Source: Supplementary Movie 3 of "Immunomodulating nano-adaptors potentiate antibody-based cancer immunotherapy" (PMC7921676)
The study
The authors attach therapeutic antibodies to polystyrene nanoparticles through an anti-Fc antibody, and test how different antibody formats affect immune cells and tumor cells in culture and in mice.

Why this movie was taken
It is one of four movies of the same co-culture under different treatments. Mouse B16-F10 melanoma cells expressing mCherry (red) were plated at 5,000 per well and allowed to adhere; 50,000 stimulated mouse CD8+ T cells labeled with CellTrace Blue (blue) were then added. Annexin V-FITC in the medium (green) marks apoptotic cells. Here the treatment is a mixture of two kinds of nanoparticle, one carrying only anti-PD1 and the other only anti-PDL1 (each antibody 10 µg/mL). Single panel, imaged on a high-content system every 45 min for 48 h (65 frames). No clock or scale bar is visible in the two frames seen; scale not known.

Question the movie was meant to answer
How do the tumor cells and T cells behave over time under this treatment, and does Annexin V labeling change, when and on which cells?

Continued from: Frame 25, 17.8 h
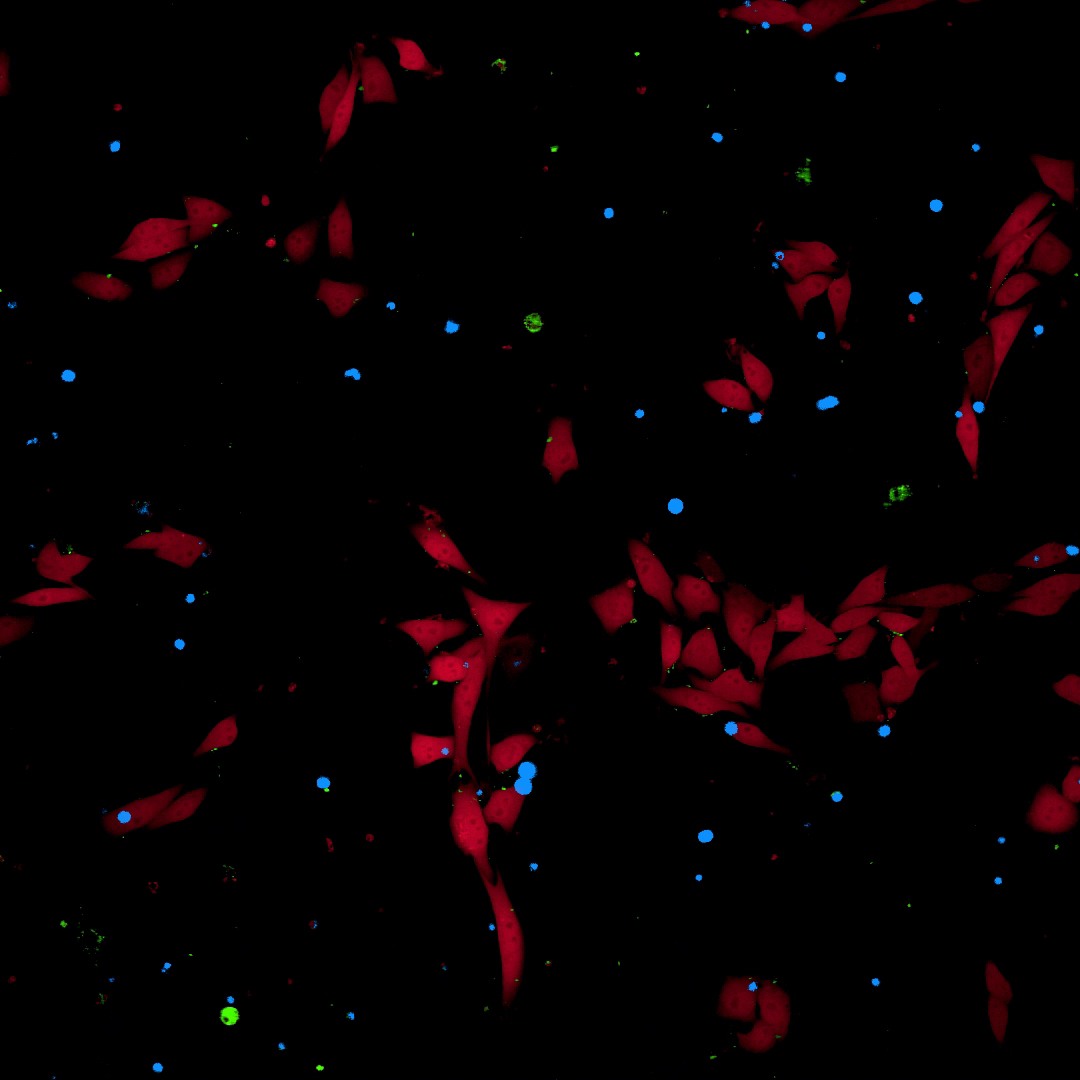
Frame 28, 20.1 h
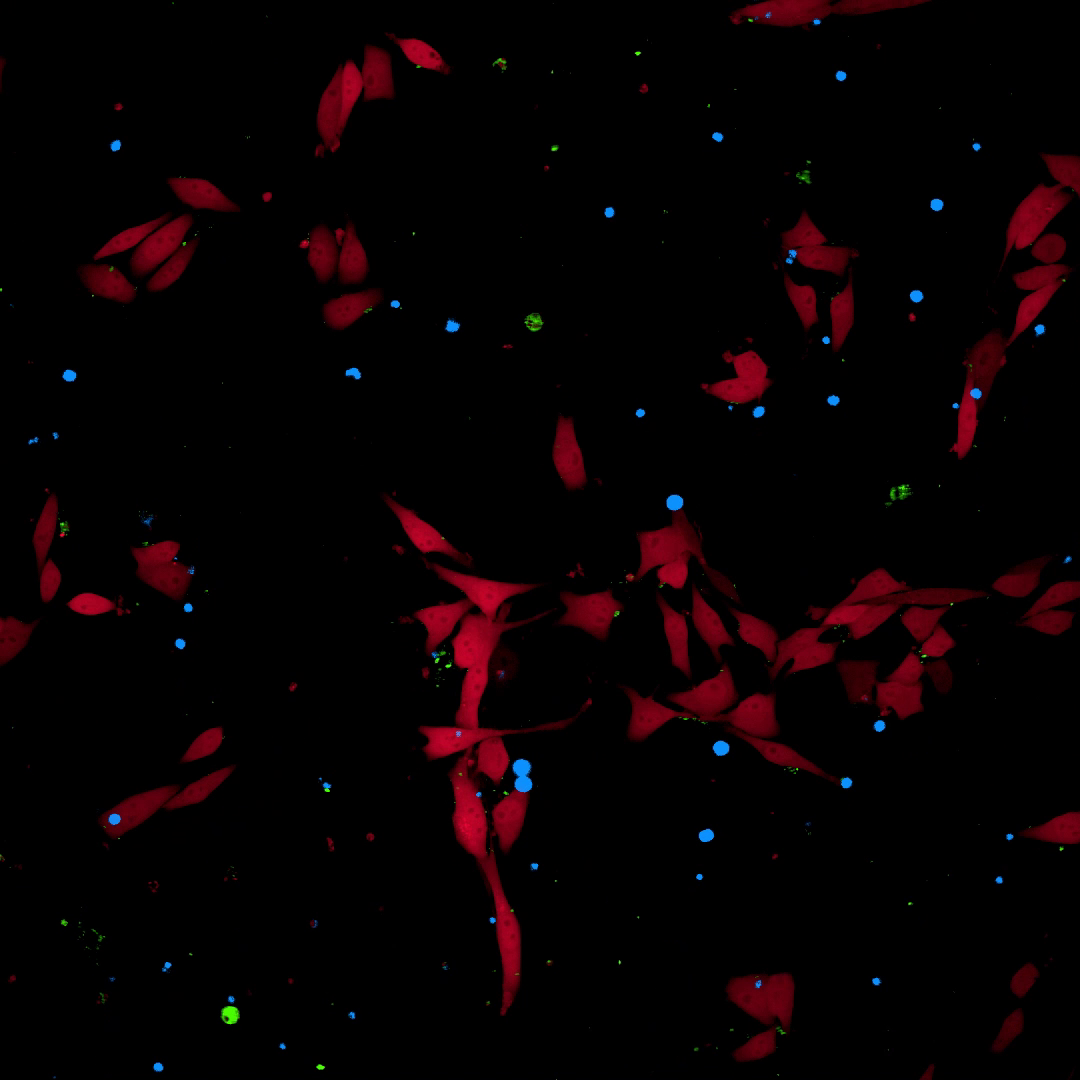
The melanoma cells keep migrating and remodelling their contacts without visible killing at 20 hours. The island opens into a looser network with elongated cells, while central cells extend long processes toward it, one reaching a neighbouring cell by 19.4 h. The two cells of the recent presumed division pull apart by 20.1 h, supporting that reading.

T-cell contact is partly reversible: the island's T cell is left behind by 18.6 h as its tumor partner moves away. Another island cell stretches up to a nearly stationary, large T cell by 19.4 h. The long-lived T-cell pair remains beside its intact partners.

One T cell with an attached Annexin V speck fragments by 18.6 h, probably dying. Annexin V also appears with CellTrace remnants beside the central chain at 19.4 h, probably T-cell debris, while the adjacent tumor cell stays intact. The T cell below the island is different: its Annexin V speck nearly fades at 18.6 h and is stronger again at 19.4 h, while the cell stays round and is reached by a tumor process by 20.1 h. Label that varies between frames on an unchanged cell fits debris turning in and out of focus better than death.

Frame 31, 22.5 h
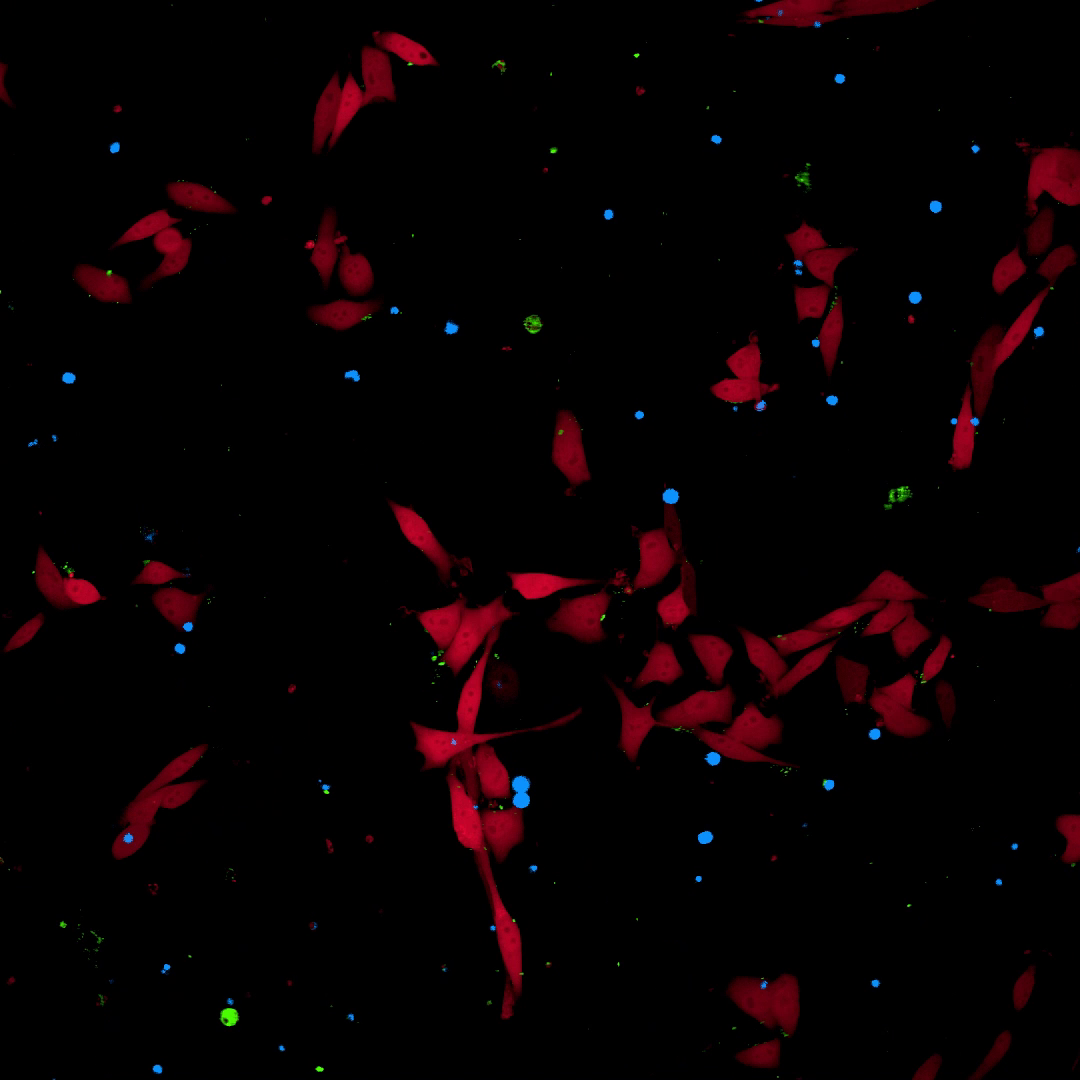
The melanoma cells keep migrating and dividing without visible killing at 22.5 hours, even under an attached T cell. In the left spindle group, the tumor cell carrying a T cell rounds into a smooth sphere at 20.9 h and is two lobes by 21.7 h, making four cells where there were three: a mitosis. Its T cell is out of view at the rounding and is back on one daughter by 22.5 h, so many hours of contact have not stopped this cell from completing division.

The island opens further as its cells slide apart, and the uppermost central cell swings across to meet it, leaving mCherry fragments where contacts broke, probably torn processes or older debris. A large notched tumor cell resolves into two, by late division or by overlapping neighbours separating.

T-cell adhesion persists: the long-lived pair shifts with its intact partners, the island's large T cell stays at the tip of a thin tumor process, and another follows a shortening process. That last one keeps its small, varying Annexin V speck, insufficient to call it dying. The T cell beside the notched pair becomes granular with mCherry at its edge, perhaps deteriorating or holding tumor membrane.

Annexin V on the isolated cell above the island remains one speck, consistent with debris on an intact cell.

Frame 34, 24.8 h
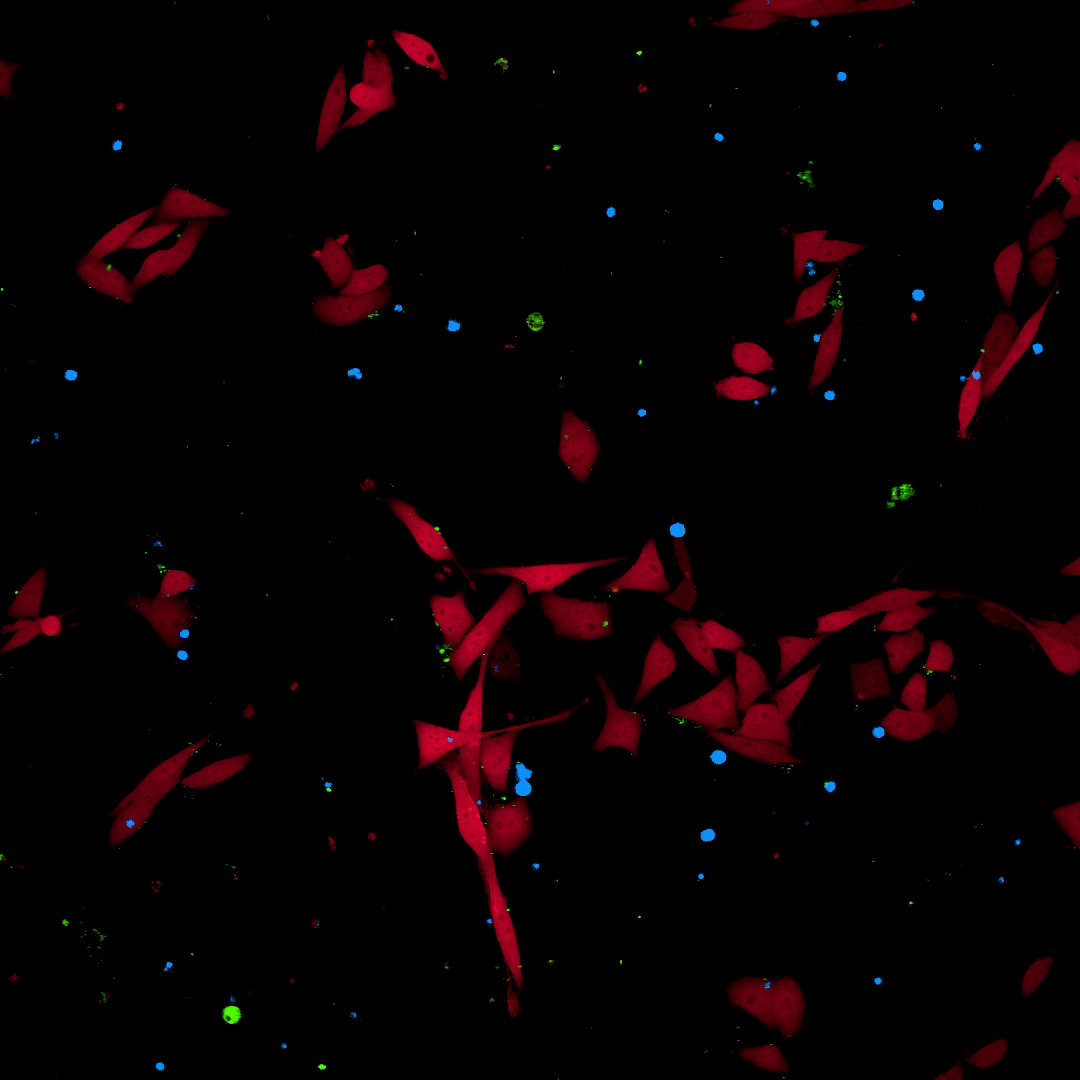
The melanoma cells remain motile and viable in appearance at 24.8 hours, with no effective killing by the T cells. The notched pair separates into two smooth, oval cells by 24.0 h, showing that both are intact. A rounded cell in the upper-left group elongates and the group opens into a ring, while tumor cells in two other groups become compact and round. These could be entering mitosis or simply contracting; none gains extensive Annexin V.

The island's large T cell moves toward the island as the thin tumor process beneath it shortens, the strongest sign here that this contact is mechanical adhesion. It stays smooth and round, and its tumor partner stays intact.

The long-lived T-cell pair, now beside the central chain, begins to fail: one member frays between 24.0 and 24.8 h without Annexin V, while the other stays smooth and both tumor partners stay intact. Deterioration, shape change or focus are all possible. The granular T cell beside the notched pair is reduced to a smaller remnant, which favours deterioration. Annexin V specks thicken beside the upper-right tumor group, probably as debris, while the isolated cell's speck dims.

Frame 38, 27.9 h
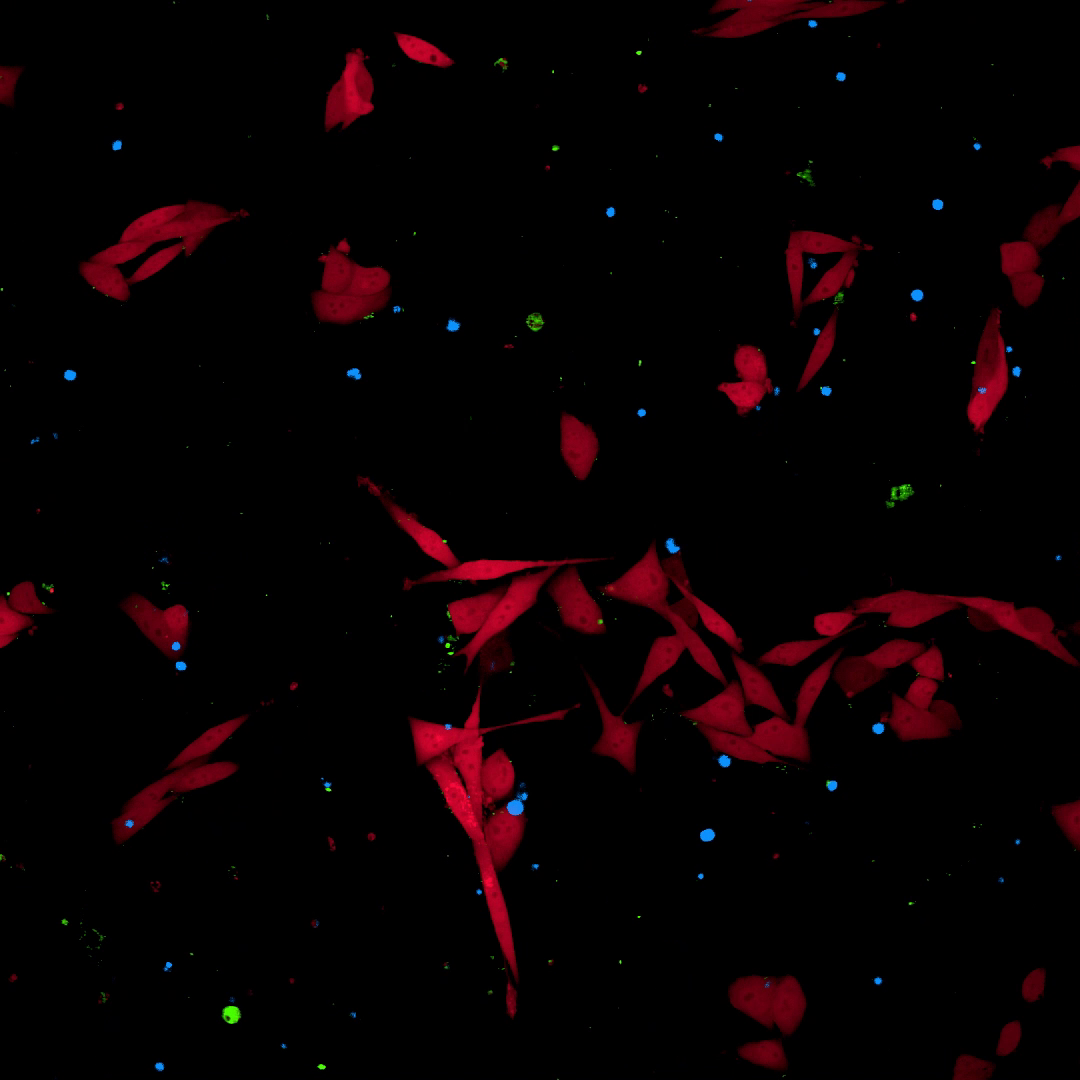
The melanoma cells keep remodelling, and contact with T cells still does not kill them at 27.9 hours. In the island, polygonal cells lengthen into spindles from 26.3 h and link up into an open network, probably by extending along and pulling on neighbours. A rounded cell in the upper-left group of few cells flattens without Annexin V, so it was not dying. The separated notched pair touches again by 26.3 h; its lower cell gains ragged edges by 27.9 h, perhaps from ruffling or retraction, also unlabeled.

T cells fare worse. The large one at the tip of the island's tumor process, smooth at 25.5 h, sheds a lobe at 26.3 h and is smaller and irregular by 27.9 h, while its tumor partner stays intact. In the long-lived pair, the frayed member dwindles to specks by 27.1 h, now favouring breakdown, and the survivor slides into the gap between their two tumor partners. Both partners are still intact, so after a day of contact it is a T cell, not a target, that is failing. Neither T cell gains obvious Annexin V, so the death route is unproven. A second, younger pair, reached by a migrating tumor cell at about 21 h, stays on that intact cell.

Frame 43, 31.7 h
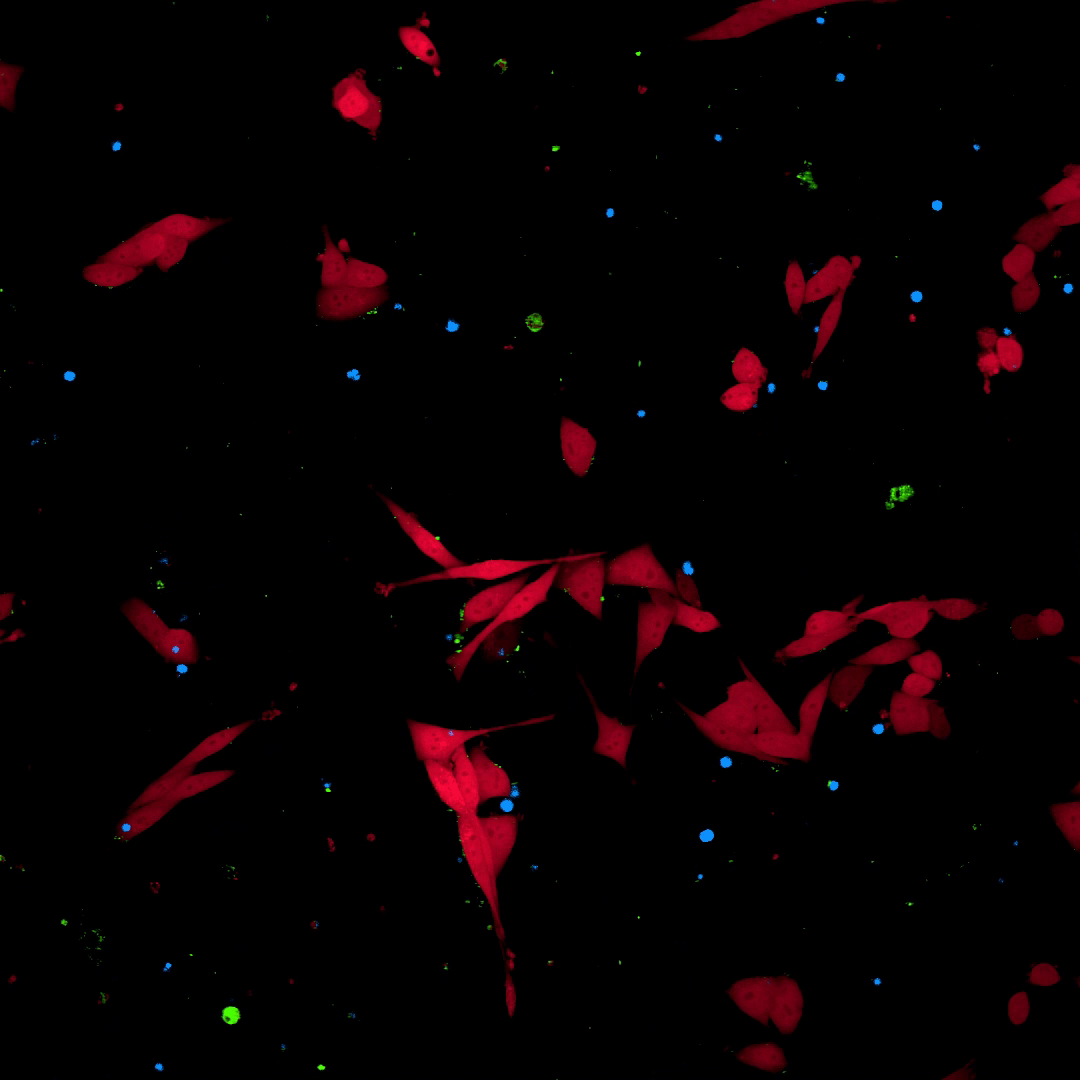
The strongest candidate yet for tumor-cell injury appears: the isolated spindle-shaped melanoma cells near the upper-right group, which carried T cells on and beside them, pull in by 29.4 h, round into two lobes by 30.2 h, and are a cluster of uneven rounded bodies by 31.7 h. A T cell is still alongside. Blebbing after T-cell attack is possible, but the pieces keep mCherry and gain no clear Annexin V, so division, contraction or cells pulling apart remain open.

Elsewhere the tumor cells contract and regroup. The upper-left ring closes into a compact sheet and then lengthens, the group above it draws into one compact mass, the island's far chain breaks with rounded end cells, and the long central spindle shortens, leaving a beaded tip that is probably retracted process. The notched pair's lower cell smooths by 28.6 h, so its ragged edge was reversible.

Of the long-lived T-cell pair, one member survives between its two intact tumor partners after nearly 32 hours, with its companion's CellTrace specks beside it. The younger pair stays on its own intact tumor cell. The island's irregular T cell follows the tumor edge without shrinking much further, so its deterioration is not clearly progressing.

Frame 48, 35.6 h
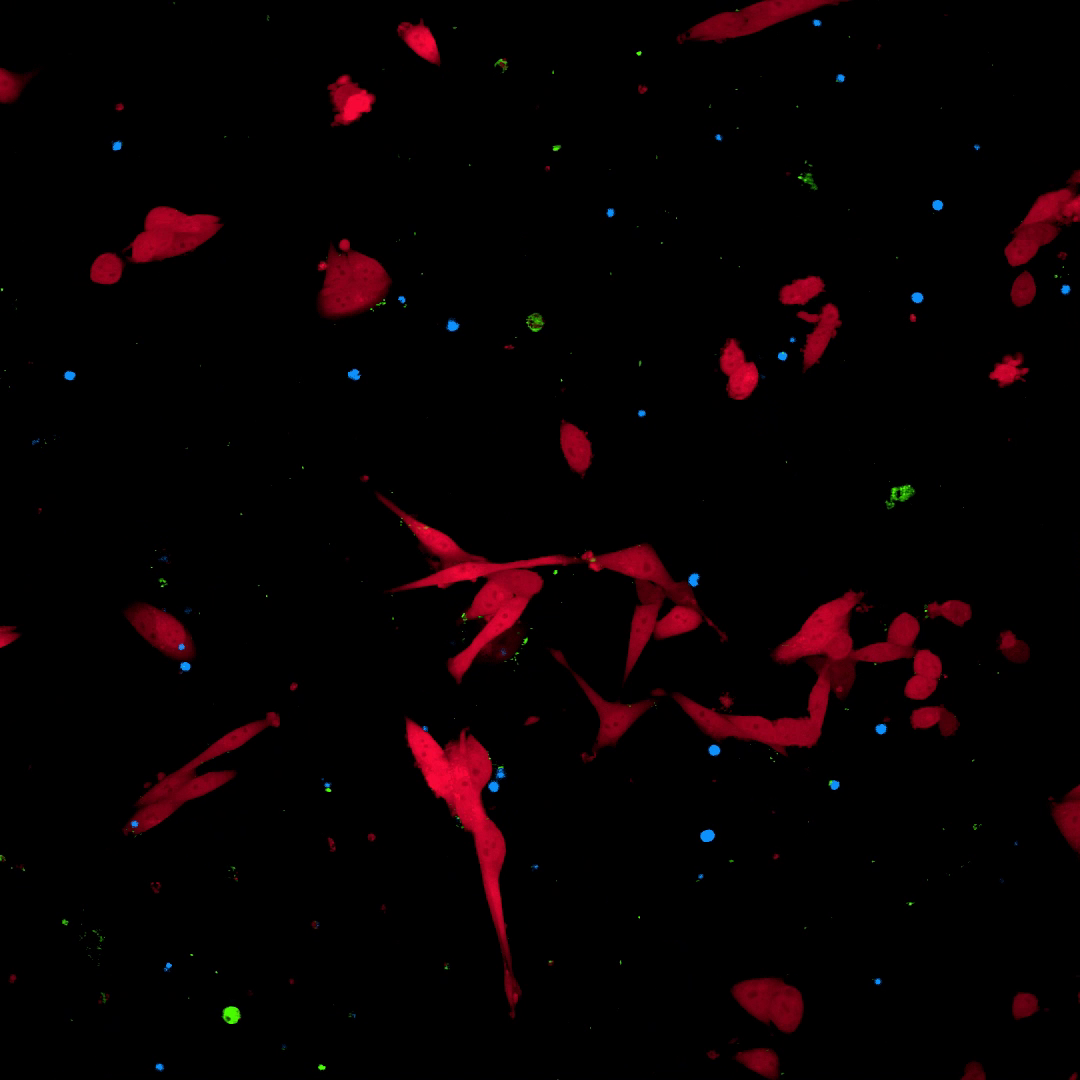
Several melanoma cells now look stressed, and a few are lost. In the suspect cluster near the upper-right group, one rounded cell separates at 32.5 h and is gone by 33.3 h, leaving one compact body that is ragged at 34.8 h and star-shaped at 35.6 h, with no T cell beside it; this favours injury over division. In the island's sheet, a gap opens and a knobbly rounded cell appears there at 34.1 h. Its mCherry is gone by 35.6 h except for a faint, ragged remnant, which fits rupture better than clean detachment, and the sheet is a narrower strip.

Other tumor cells also become lobed or ragged: some near T cells, but one group in the upper left without an obvious T-cell partner. All retain mCherry and none gains extensive Annexin V, so blebbing here does not prove apoptosis. In the companion IgG and free-antibody movies, one field each, tumor cells at this age are still spread and multiplying. General culture stress is therefore a weaker explanation than something in this treatment, either T-cell attack or the particles themselves.

The lower-central cells draw together around the survivor of the long-lived T-cell pair, which looks smaller at 34.8 h. The younger pair still sits on intact tumor cells, now within a single oval outline.

